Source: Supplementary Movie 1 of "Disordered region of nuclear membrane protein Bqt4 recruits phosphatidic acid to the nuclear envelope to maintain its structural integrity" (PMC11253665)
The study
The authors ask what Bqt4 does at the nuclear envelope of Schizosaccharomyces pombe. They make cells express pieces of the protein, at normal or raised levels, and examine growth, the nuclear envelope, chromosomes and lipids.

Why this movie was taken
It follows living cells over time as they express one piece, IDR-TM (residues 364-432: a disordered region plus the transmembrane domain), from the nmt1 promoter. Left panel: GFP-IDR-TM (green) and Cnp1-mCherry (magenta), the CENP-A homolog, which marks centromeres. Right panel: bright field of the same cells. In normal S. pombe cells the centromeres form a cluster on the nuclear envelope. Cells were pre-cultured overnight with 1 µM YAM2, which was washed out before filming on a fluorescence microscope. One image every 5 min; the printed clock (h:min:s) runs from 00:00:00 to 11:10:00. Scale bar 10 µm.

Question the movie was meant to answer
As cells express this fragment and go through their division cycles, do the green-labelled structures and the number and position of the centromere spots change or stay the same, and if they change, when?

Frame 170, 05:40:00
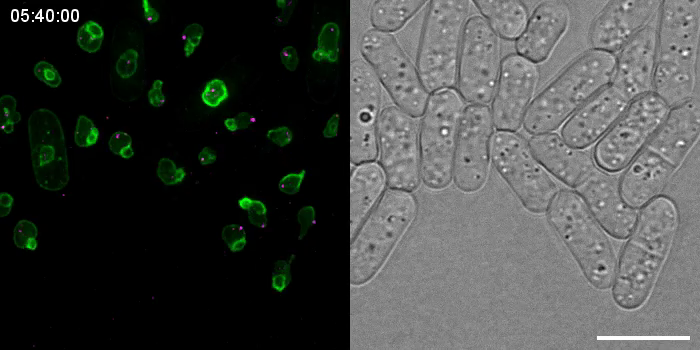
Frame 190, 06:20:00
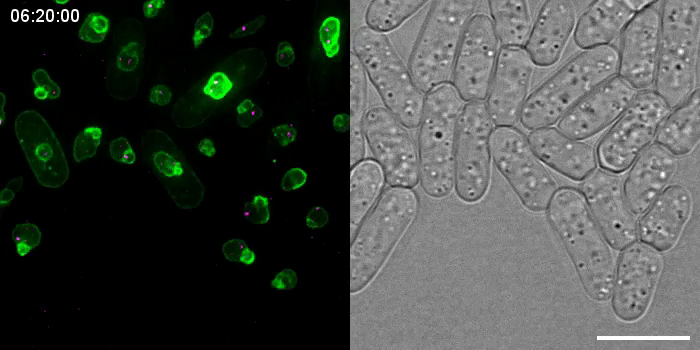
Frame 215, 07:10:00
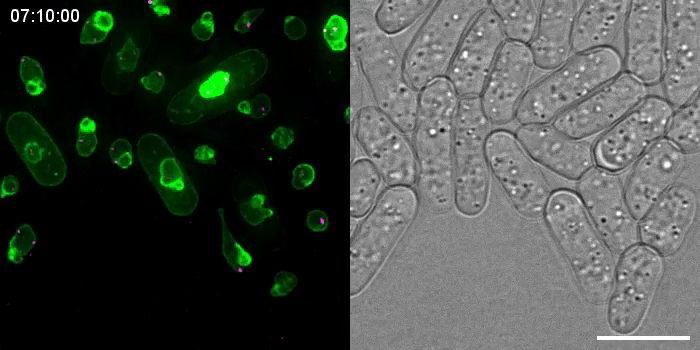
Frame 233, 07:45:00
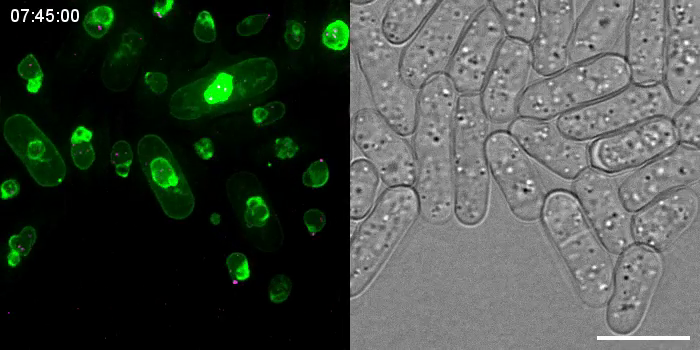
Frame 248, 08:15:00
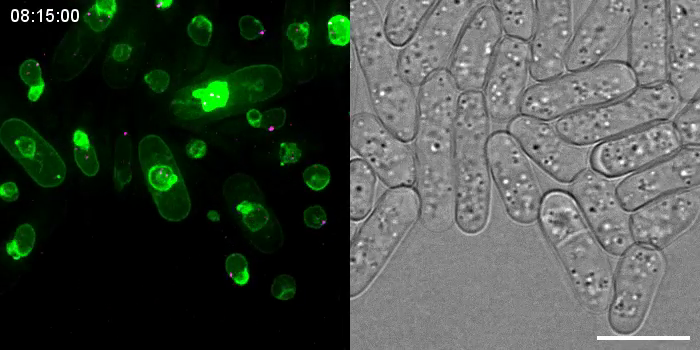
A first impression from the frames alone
A small daughter nucleus stays small and patchy for hours, then the cell septates around it. Seen: the 05:25 division is unequal. The smaller daughter becomes a compact, speckled nucleus that is still clearly smaller than its neighbours more than three hours later; a septum forms from about 08:50 without visible nuclear stretching, and the nucleus then loses its round outline. Known: fission yeast normally hold nuclear size in proportion to cell size, so an undersized nucleus should grow back. Inference: this nucleus may lack chromatin, import capacity or usable envelope, for example through chromosome loss or because fragment-rich membrane went to its sister. Failure of size recovery is not explained in the notes and could precede the abnormal septation.

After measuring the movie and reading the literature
One undersized yeast nucleus fails to catch up
In one fission yeast cell making too much of a nuclear-membrane protein fragment, a nucleus born small stayed small for over three hours while its cell grew, and the cell then built a dividing wall with all visible nuclear label on one side; two other small nuclei in the same movie, though not quite as small at the start, grew faster.

First, what could not be tested: DNA content, nuclear import, an independent envelope marker and true volume. The cause is therefore unknown, and the report rests on one nucleus.

The observation itself holds. At 5:10-5:30 a nucleus with a thick membrane whorl divides unequally; the whorl stays with the lower daughter and the upper one is a small, dim bulb. Over three hours this nucleus becomes filled and speckled and grows only from 2.76 to 3.41 µm², while its cell outline grows by about 29%. The rough nucleus/cell volume ratio is near 0.05 at both times measured, against a published normal value of 0.08.

Two other small daughters, A and G, grew faster with the same method (0.62 and 0.56 against 0.24 µm²/h). They judge the measurement able to see recovery, and they weaken the idea that losing the whorl to the sister prevents growth. But they began larger, and their descent was followed by eye. Other results go against a special defect: B and E, of normal size, also grew slowly, and in relative terms (+11%, +10%) less than the focal nucleus (+24%). Nuclear and cell growth of the focal cell are close to proportional, so "did not catch up" is safer than "stopped growing".

The focus objection was tested. Area does not depend on how ring-like the nucleus looks (r = -0.10), so a cap section is unlikely, though some underestimate is possible.

A septum appears from about 8:50-9:05 beside a compact nucleus already at one end. All visible nuclear green stays on one side, so the other compartment probably has no nucleus. The nucleus then loses its outline, and green reaches the cell outline and septum. Smallness precedes the septation; that it causes it is not shown.

Chromosome loss is open. Cnp1 spots reached both daughters, but the small one's was weaker at 5:15-5:25 and not at 5:30; later it is weak, as in several other nuclei.

The paper reports missegregation, one-sided chromosomes, cut cells and likeness to ned1 mutants, and Fig. 3C shows a related septation; I found no nuclear size or its persistence. Unequal nuclei after lipid disturbance are known. The nearest work shows low ratios correcting within about one cycle; one nucleus that did not is what is left. Movie 2 is no real test. A new case of a known kind.

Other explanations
1. Fragment-rich membrane went to the sister, starving this nucleus. For: sister kept the whorl. Against: A and G, also judged by eye to be whorl-free daughters, grew; focal green rose 72%. About 10% as sole cause.
2. Only a tangential cap in focus. For: speckled and rimless is what a cap gives, and the sections are deconvolved optical sections. Against: area is 3.00 µm² in the most ring-like quartile and 3.02 in the rest, r = -0.10, maximum 3.75 over 70-108. About 15% as full explanation; partial underestimate possible.
3. General sickness. For: B and E are slow too. Against: focal cell outline grew 29% and it septated. About 20%.
4. Normal proportional growth, with too little time to correct. For: +24% area for +29% cell area; a simple coupling model needs about four generations. Against: published cells correct faster than that. Estimated gain 1.3 µm³ per 28 µm³ of cell (about 5%), with large outline error. About 25%.
5. Tracking, duplicate-frame or display artefact: contours inspected, duplicates removed, nucleus below saturation. Under 3%.
These overlap and need not sum to one.

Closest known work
Nearest: PMC6899009 (opened, passages). Same organism; cells born with low or high nucleus/cell ratio, including wild type after asymmetric nuclear division, return toward 0.08 generally within one cycle. Left as new: one nucleus, under Bqt4-fragment overexpression, that did not.
PMC4813296 (opened, passages): fatty acid synthase inhibitor shrinks nuclei; 4 of 12 normally segregating treated cells (of 25) gave large-and-small-daughter-like products, citing Saitoh 1996. Same class of unequal division; later fate of the small nucleus not in the passages read.
PMC7619396 (opened, passages): dgk1-deleted fission yeast often form daughter nuclei of unequal sizes. Same kind of event through altered lipid supply; size recovery not in the passages read.
PMC6478680 (opened, word search without a match); PMC5436639 and PMC12090705 (listings only).

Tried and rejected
Whole-field segmentation rejected as a comparison: it outlined whorls and cytoplasm; by that count the focal nucleus was not unusually small (rank 12 of 21 to 25 of 42), which I attribute to fragments, as seen in its contour pictures. First trackers lost the nucleus. Whorl starvation not supported by A and G. Cap section tested with the ring index, unlikely but not excluded. Cnp1 as proof of chromosome loss rejected: variable at anaphase and weak later in A, D and the sister too. My first draft quoted only the 5:30 Cnp1 values; the 5:15-5:25 values point the other way and are now included.

